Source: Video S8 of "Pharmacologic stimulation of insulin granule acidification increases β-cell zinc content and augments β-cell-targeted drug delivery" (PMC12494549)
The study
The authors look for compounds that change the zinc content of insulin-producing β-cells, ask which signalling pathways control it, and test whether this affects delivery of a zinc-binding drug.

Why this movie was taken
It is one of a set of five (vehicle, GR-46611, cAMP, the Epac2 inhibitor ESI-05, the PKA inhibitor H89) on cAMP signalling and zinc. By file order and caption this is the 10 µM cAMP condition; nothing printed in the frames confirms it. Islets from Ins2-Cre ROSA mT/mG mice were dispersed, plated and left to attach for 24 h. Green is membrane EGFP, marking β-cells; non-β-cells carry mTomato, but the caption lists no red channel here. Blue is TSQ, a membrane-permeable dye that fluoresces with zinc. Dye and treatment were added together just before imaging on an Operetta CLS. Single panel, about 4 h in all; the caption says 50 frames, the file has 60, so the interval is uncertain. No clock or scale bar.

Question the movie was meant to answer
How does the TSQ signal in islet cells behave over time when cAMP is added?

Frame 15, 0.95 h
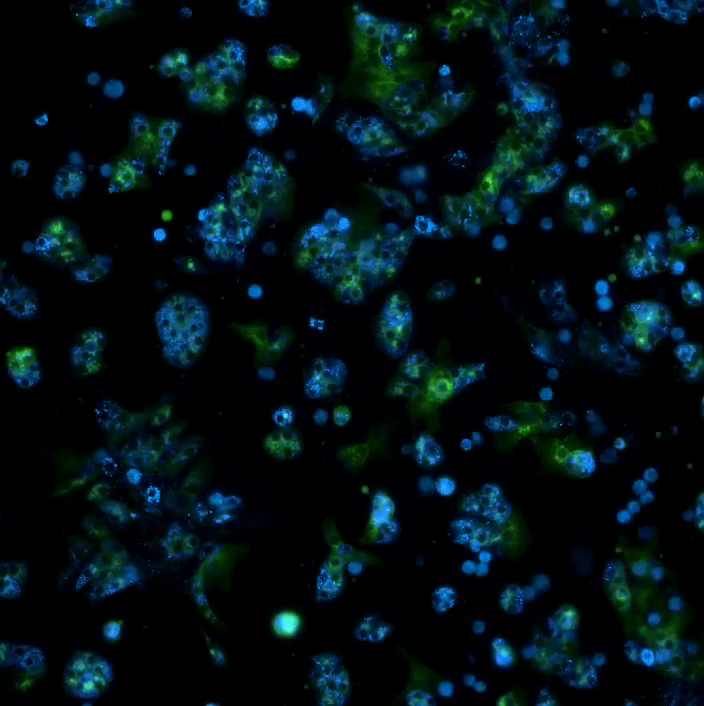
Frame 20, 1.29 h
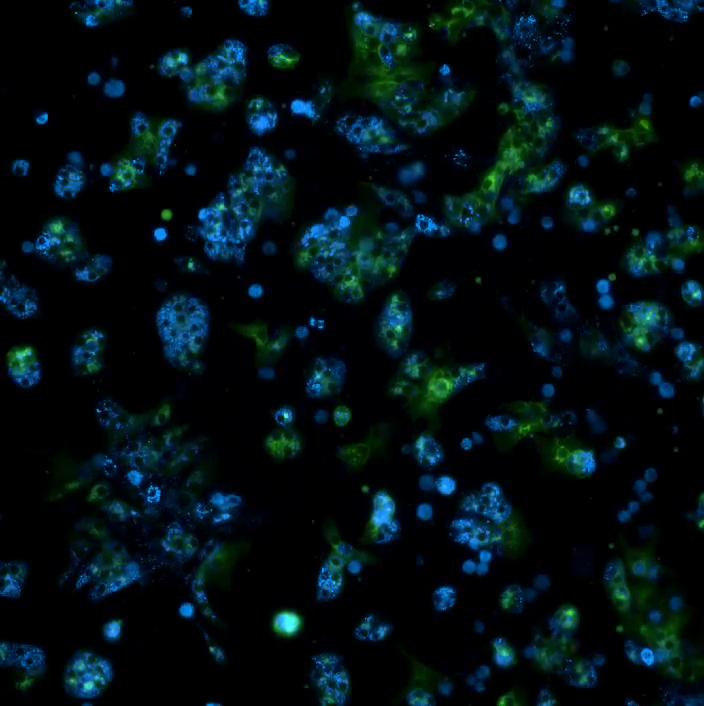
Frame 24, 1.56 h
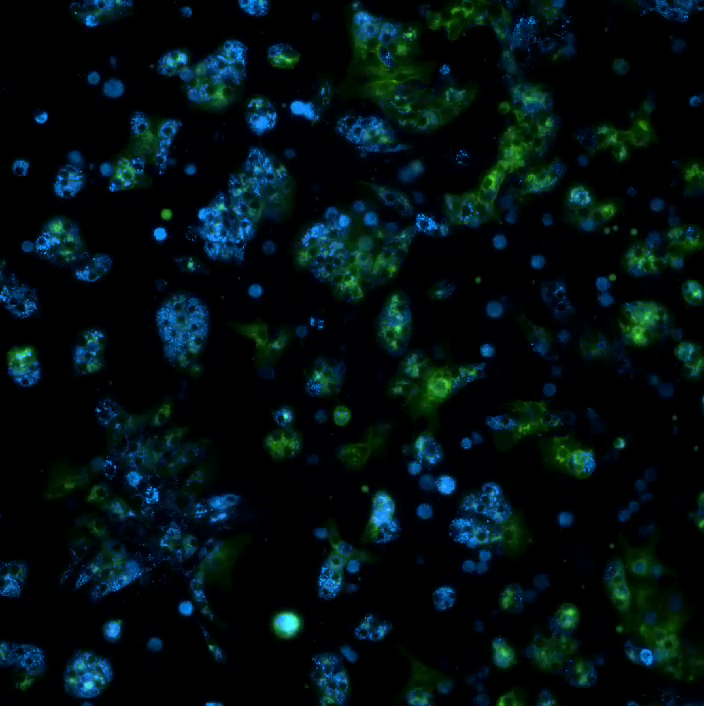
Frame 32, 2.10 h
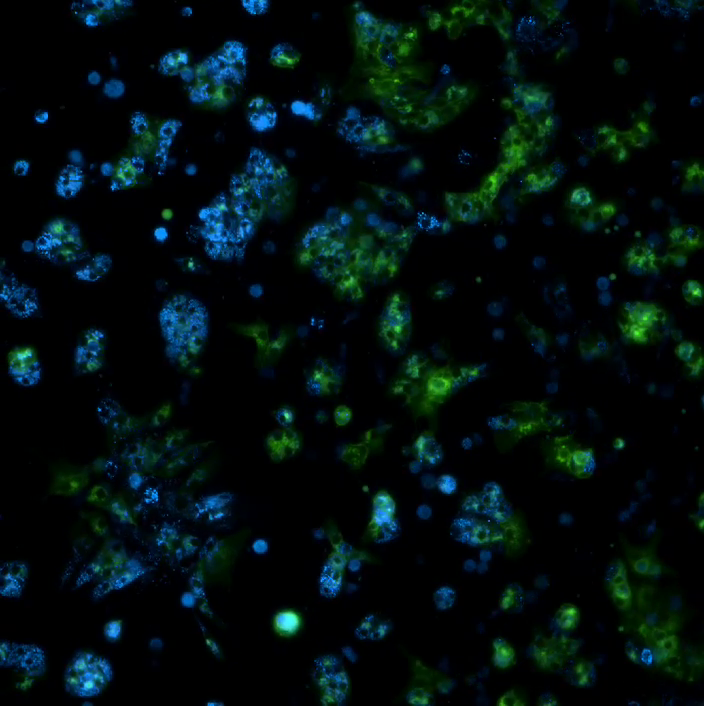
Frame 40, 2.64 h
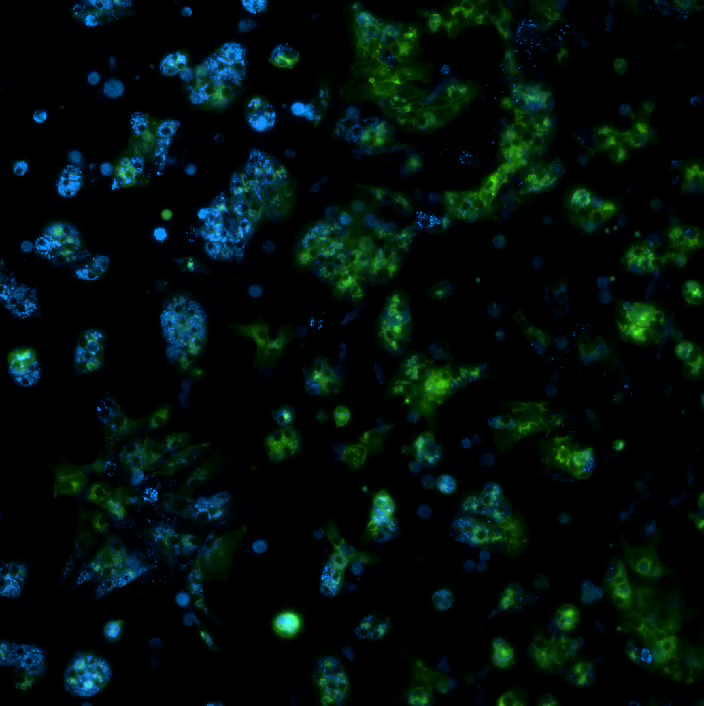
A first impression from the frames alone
TSQ loss crosses the culture as a slow front and ignores cell identity. Seen: β-cells near the long cluster peak at about 0.9 h and then fade. The middle follows, and the far side peaks only at about 1.9 h. EGFP-negative settled cells fade with their β-cell neighbours. Known: cAMP-driven exocytosis is a property of secretory cells, so it should not dim non-β-cells in step. Inference: a local change in dye, pH, temperature or a diffusible factor crosses the dish. A signal relayed from cell to cell is a more remote option. The vehicle movie of the set rises throughout, and ESI-05 reportedly gives a similar fall, so the pattern does not follow a simple cAMP–Epac2 logic.

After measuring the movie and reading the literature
Zinc-dye fading sweeps across a culture dish
In the cAMP movie the zinc-dye signal fades from one side of the field to the other over hours while fluorescent rods appear between the cells, which suggests, but does not prove, that dye is coming out of solution rather than the cells losing zinc.

The cause is not proven: no test here identifies the rods or shows that they drive the fading, and rod timing is mixed. What is secure is the front, in one movie.

After drift correction I followed 172 cell-sized regions under cAMP; 133 reach half-loss and 39 do not. On the right edge peak comes near frame 15 and half-loss at frame 24; in the centre half-loss is near frame 30; many top-left cells never reach it. Half-loss time correlates with horizontal position at rho = -0.75. The order is imperfect: a cluster at lower left fades early and a plane leaves 38% of the variance. On the right, 13 EGFP-negative regions fade at frame 26 and 25 EGFP-positive ones at frame 24. That fits indifference to identity but is too few, without a red channel, to establish it. Vehicle and GR-46611 movies rise without a gradient, so bleaching and focus are poor explanations.

None of the five other movies shows a field-wide front. ESI-05 and GR+bafilomycin lose TSQ across the field with little or no spatial order. H89, reported to raise zinc, has one patch where TSQ collapses: 4 regions within 40 px end at 30% of peak, 6 at 40-70 px at 67%, and those beyond 140 px at 99%, with later peaks further out. Loss can thus begin locally under a drug reported to have the opposite effect.

Blue rods appear between cells in all three movies with field-wide loss: 16 by filter in GR+bafilomycin, 8 in cAMP (about five convincing), 5 in ESI-05, and none in vehicle; GR-46611 hits looked like artefacts. The filter works worse among bright cells, so the contrast is partly biased. Of five traced cAMP rods, four become visible after nearby cells peak, and one before; four precede local half-loss and one coincides with it. Rods are not concentrated where fading starts.

TSQ is poorly soluble and was added with the compounds and imaged at once. The best single explanation, at about even odds, is that dye comes out of solution and nearby cells give up reversibly bound dye. A travelling change in the medium, or real zinc loss with rods as a by-product, remains possible.

The paper plots the average rise and fall (Figs 5D, 4G, S9A) and reads it as zinc loss. I found no mention of the front, rods or H89 patch. Deciding tests: a cell-free dye well with each compound, brightfield, washing after loading, a soluble sensor, replicate fields with the plate rotated, and total zinc.

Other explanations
1. Another travelling change in the medium: pH, temperature, evaporation, uneven compound (about 20%). For: order in space, little sign of identity dependence. Against: predicts neither rods nor a roughly 100-px sink in S10; small molecules should even out over this distance in minutes (inference). No pH or temperature readout, so untested.
2. True zinc loss driven by the treatments, as the paper says (about 15%). For: n = 3 time courses, 24-h R7T1 dose response, S9A. Against: side-to-side order in 1 of 1 cAMP movie; 13 EGFP-negative regions fade at a similar time; cAMP crosses membranes poorly (general knowledge); Epac2 inhibitor gives the same fall; a local loss also under H89. Rods could then be a by-product.
3. Local toxicity or membrane damage (about 6%). For: the central cell in S10 fades first. Against: EGFP outlines mostly persist; no death dye, so untested.
4. Relay from cell to cell (about 5%). Against: separate clusters and loose blobs fade in order.
5. Bleaching, uneven light or focus (about 4%). Against: S6 and S7 rise throughout without a gradient (plane R2 0.01 each). Plate rotation not available.

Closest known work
Nearest: PMC12494549, the source (opened): same movies and the same average TSQ fall; it reads this as zinc loss and does not describe position or rods in what I read. What is left as new is only the spatial order in S8, the H89 patch and the rods. PMC7796522 (opened, review): TSQ has low water solubility; no live-cell front. PMC10141224 (opened): TSQ at 100 uM for 30 min with 0.3% BSA, then washed twice; no hours-long unwashed imaging or precipitation in the passages returned. PMC6557626 (not opened, abstract seen): cAMP/Epac2 controls the fusion pore; bears on the zinc-release rival only. Searches for dye precipitation found nothing closer.

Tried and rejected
Broad count of new extracellular objects: went against my reading (vehicle 470, GR 312, H89 287, S5 152, S8 129, S9 80), rejected because the marked objects were largely halo rims of brightening cells. Sharp-spot counts by x quarter do not show puncta concentrated on the early-fading side: at frame 60 in S8, 309, 236, 178, 134 from left to right; dominated by cell texture, so the late puncta seen by eye are not used as evidence. No other movie has a gradient like S8 (plane R2 0.40); the rest are 0.01-0.10. S9 order is marginal (Moran for loss 0.12, chance maximum 0.10; for peak time 0.14, chance maximum 0.17) and S5 has none (-0.03). The S10 patch centre was chosen after seeing the map, but its Moran 0.70 against 0.18 needs no centre. Rod onset against local turnover: mixed, given above. A first script failed on syntax. S1 and S2 (red channel), S3 and S4 were not opened: five-movie limit.

